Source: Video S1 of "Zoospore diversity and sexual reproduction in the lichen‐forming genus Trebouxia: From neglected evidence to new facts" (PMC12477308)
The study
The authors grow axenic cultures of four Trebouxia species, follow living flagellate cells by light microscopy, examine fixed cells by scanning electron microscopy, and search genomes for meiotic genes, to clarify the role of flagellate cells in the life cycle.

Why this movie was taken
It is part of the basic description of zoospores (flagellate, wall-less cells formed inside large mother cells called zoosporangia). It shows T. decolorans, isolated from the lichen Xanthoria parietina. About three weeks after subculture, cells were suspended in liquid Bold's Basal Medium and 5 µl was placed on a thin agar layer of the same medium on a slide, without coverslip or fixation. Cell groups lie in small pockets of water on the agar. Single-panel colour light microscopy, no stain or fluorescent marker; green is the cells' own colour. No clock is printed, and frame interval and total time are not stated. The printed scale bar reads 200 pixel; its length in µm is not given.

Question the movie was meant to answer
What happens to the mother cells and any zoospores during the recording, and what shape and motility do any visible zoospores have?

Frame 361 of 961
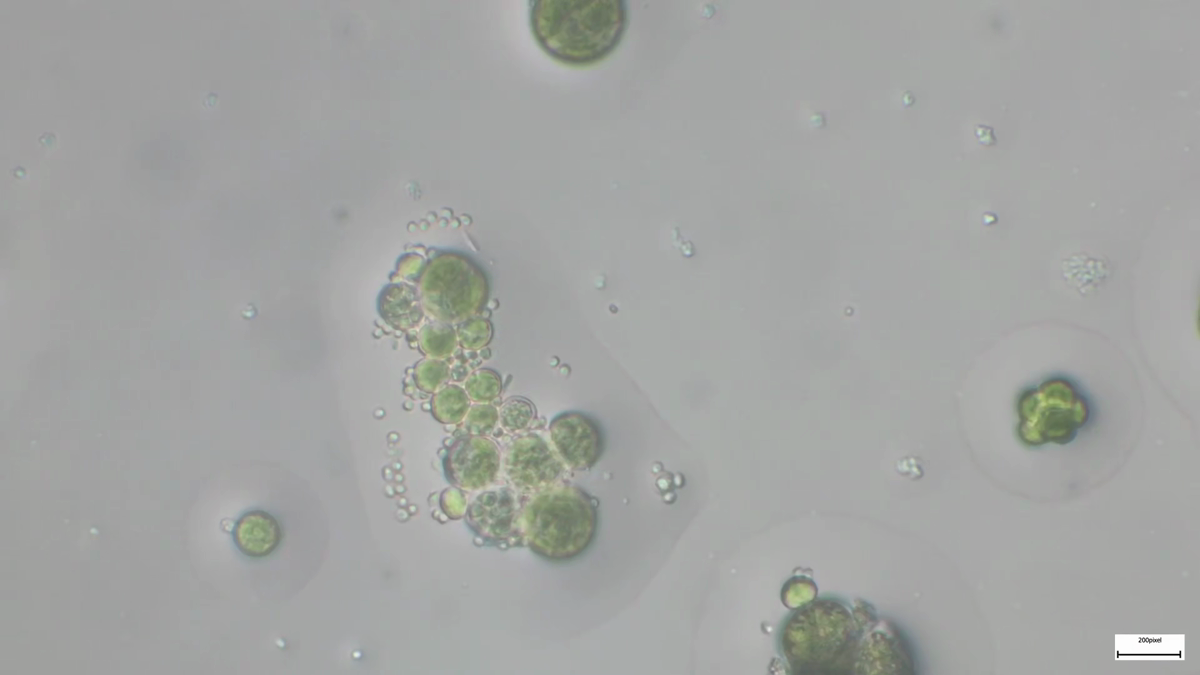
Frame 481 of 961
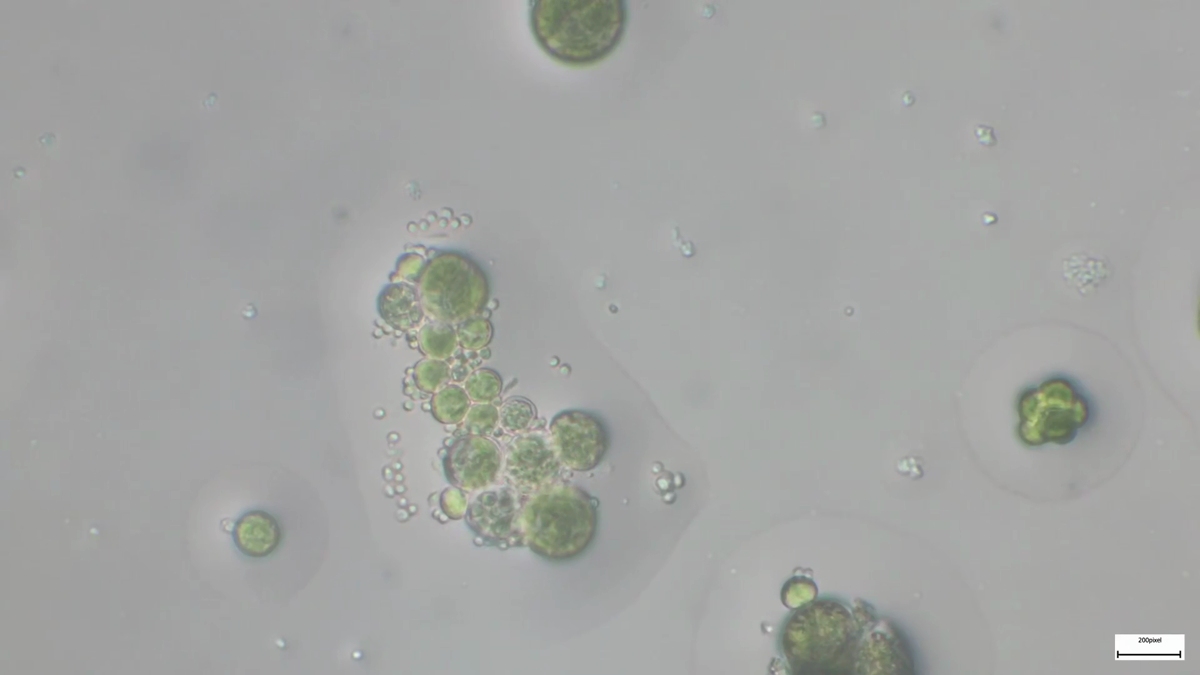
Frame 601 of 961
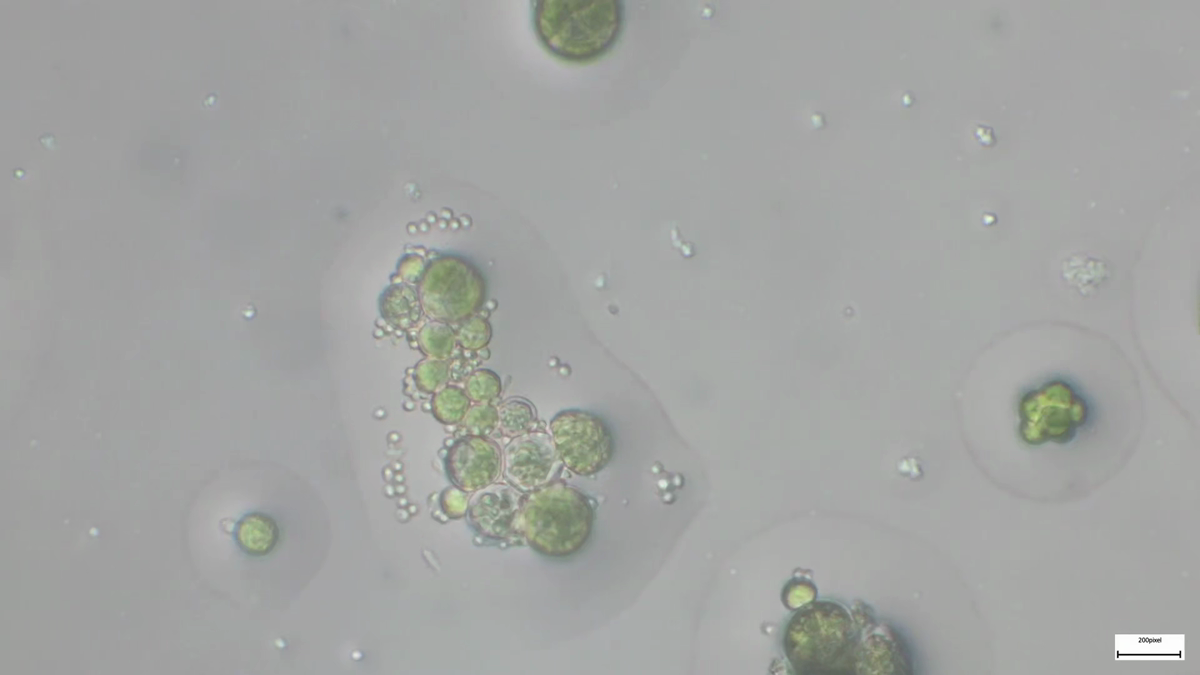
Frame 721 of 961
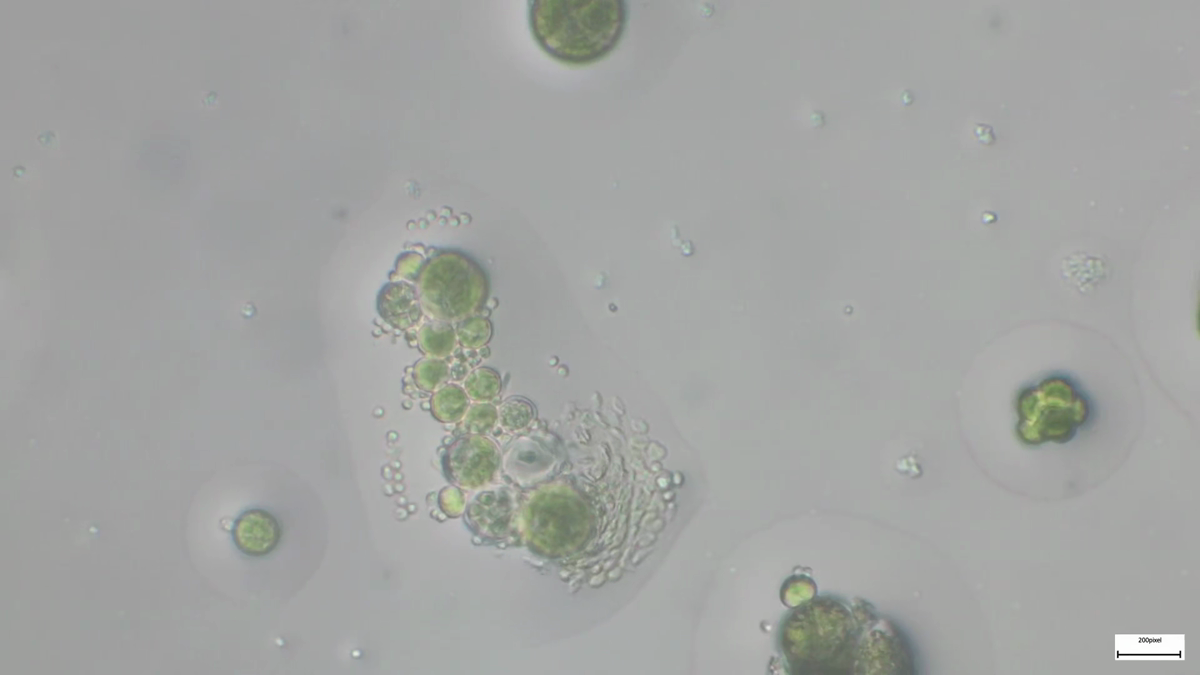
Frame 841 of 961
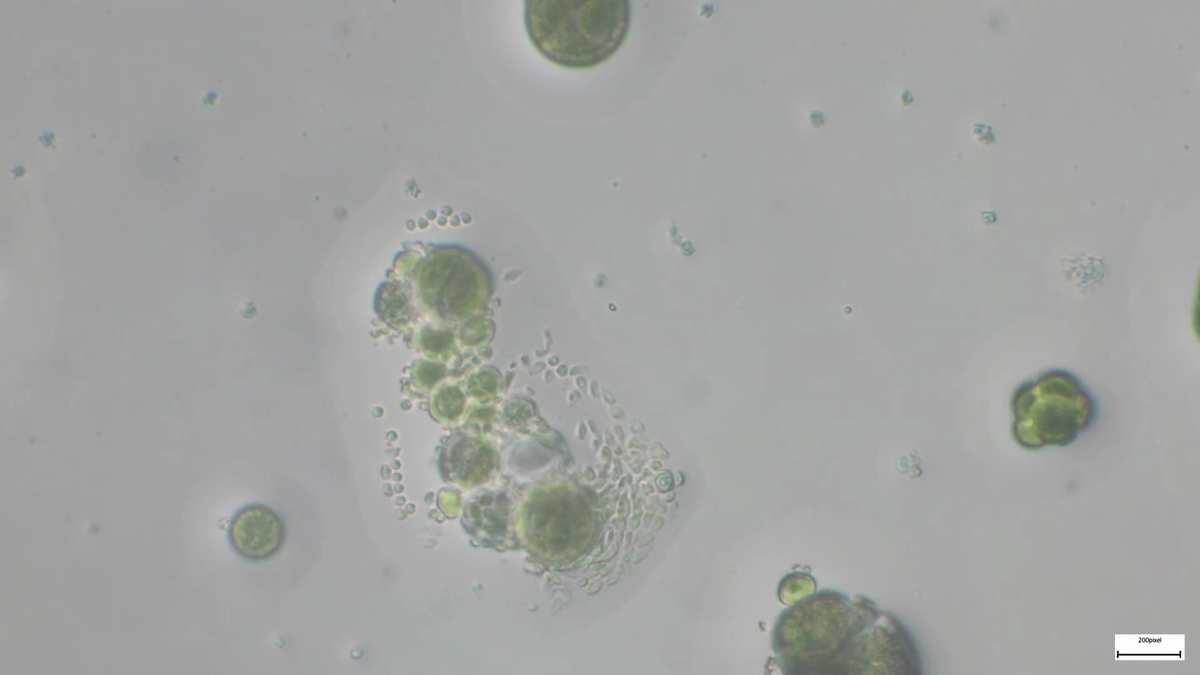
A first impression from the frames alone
Pressure seems to be held jointly by mother wall and sac until the burst: the wall keeps its outline while emptying and folds only afterwards. The granular mother cell loses most of its green between about 467 and 659, yet its wall stays round and similar in width. Folds are conspicuous only in the sampled frames after the sac bursts (686, 714). A wall squeezing its contents out by contraction should shrink as it empties. A persistent outline means fluid or clear gel replaces the departing daughters. Folding at or after the burst would fit one continuous pressurised compartment whose turgor drops when the sac opens. The inferred mechanism is swelling of a hydrating matrix that drives transfer, with the mother wall as a passive shell. This is a more specific and testable idea than simple rupture of the sporangium.

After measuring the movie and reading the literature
Spore case empties but its wall stays round
In two filmed algal mother cells (2 of 2 that could be seen clearly), most or much of the contents moved into a gel-bound sac while the old wall stayed round, and the wall did not collapse when the sac opened; whether the two shared one pressurised space was not tested.

The idea of one sealed, pressurised space shared by mother wall and sac needs an osmolarity series or an excluded dye. Neither exists, so the mechanism is untested. What the movies can show is shape and timing, in only two readable cells.

When a Trebouxia decolorans mother cell releases its zoospores, they pass together into a bulging sac. In Video S1 the sac opens between frames 671 and 673. By then the mother cell has lost about half its green signal and the sac's area has grown by about 60%. Left and upper parts of the wall move less than half a pixel from 601 to 671. The lower right moves inward about 3 pixels, but a focus change and equally large variation in a control cell make that uncertain. So the roughly constant outline is partly confirmed.

Folding only after the burst is not confirmed. A flat facet and streaks appear from about 595 to 671, and most later fold-like marks are leftover zoospores that leave by about 741. One faint arc does become clearer, and the right rim changes shape after the burst, bulging outward rather than sagging.

Emptying shows no large step at the S1 burst: -10.4 then -9.3 units per 100 frames. This is weak evidence. A larger measuring disc slows from -9.0 to -6.5, and control cells drift by up to 8 in one window.

Video S3, same species, repeats the round, clear shell before and after the sac opens. Thus 2 of 2 readable cells show no collapse. Other S3 results cut both ways. The sac-side edge retreats before opening against steady controls, but the lower edge first moves outward, so shrinkage is mixed with displacement. Emptying falls from -97 to -29 and then stops around opening, leaving a green plug. A shared drive would predict that, although little remained to leave. Videos S2 and S4 hide the wall.

The authors already describe a gelatinous sheath and a crack in the wall. Their Fig. 1 shows both cells, and Fig. 4 shows one empty shell staying round for 9 days. A stiff wall that keeps its shape by itself explains these pictures without a shared pressure chamber. A stiff wall would also hide a pressure drop, so the chamber idea is unsupported rather than disproved. Gel hydration, wall recoil and swimming remain untested contributors, and the solid part is mostly in the paper.

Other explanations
1. One sealed pressurised compartment (first reader). For: S1 rim changes shape after burst; S3 loss rate falls from -97 (170-181) to -29 (181-190) to about 0 per 100 frames around opening. Against: no collapse in 2 of 2; folds already present before the S1 burst; no large S1 rate step (precision limited). A stiff wall need not fold when pressure drops, so this is unsupported, not excluded. About 0.2.
2. Elastic recoil of the mother wall helps expulsion. For: S3 sac-side edge retreats and arc-fit radius goes about 40 to 36-37 px by 176-180. Against: S3 lower rays first move OUT (ray 80: 35.5 to 41.2 px), so part is shift or reshaping; S1 wall mostly stationary. About 0.3 as contributor.
3. Swimming by daughters. For: streaks and exit tracks at 600-735 in S1 continue after burst. Against: early transfer is slow and packed; no flagella resolved. About 0.35 as late contributor.
4. Focus artefact. Explains much of the few-pixel S1 displacement, not the absence of collapse. Contributions can overlap.

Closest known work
Nearest, opened: PMC12477308, the source, same cells, sheath and crack. Left as new: only the measured outline and emptying order in 2 cells. PMC12835649 (passages): same group's protocol, no release mechanism found. PMC11132054 (passages): moss antheridium burst by hydration and wall energy, with osmotic tests; different organism and structure. PMC12818911 (passages): turgor in chytrid sporangia by osmotic shock; no sac. PMC12691653 (not opened; abstract): bacterial sporangia swell with water, then the envelope breaks. Older phycological literature is largely outside this search.

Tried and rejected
S3 arc fits jump at 170 and after 186 (up to 60 px), so those values were dropped; the second S3 edge method also jumped inward to the protoplast at 170-176. Tracks near the sac (S3 -10/0 deg after about 155; S1 310/330 deg after about 641) switched edges and were not used. Interior texture cannot separate folds from daughters. My earlier claim that an unchanged S1 rate counts strongly against a shared compartment was weakened after controls drifted and S3 behaved differently. S1 exposure steps at about 145-247 precede the interval; S3 has a jump at frame 78, so S3 was measured from 80.

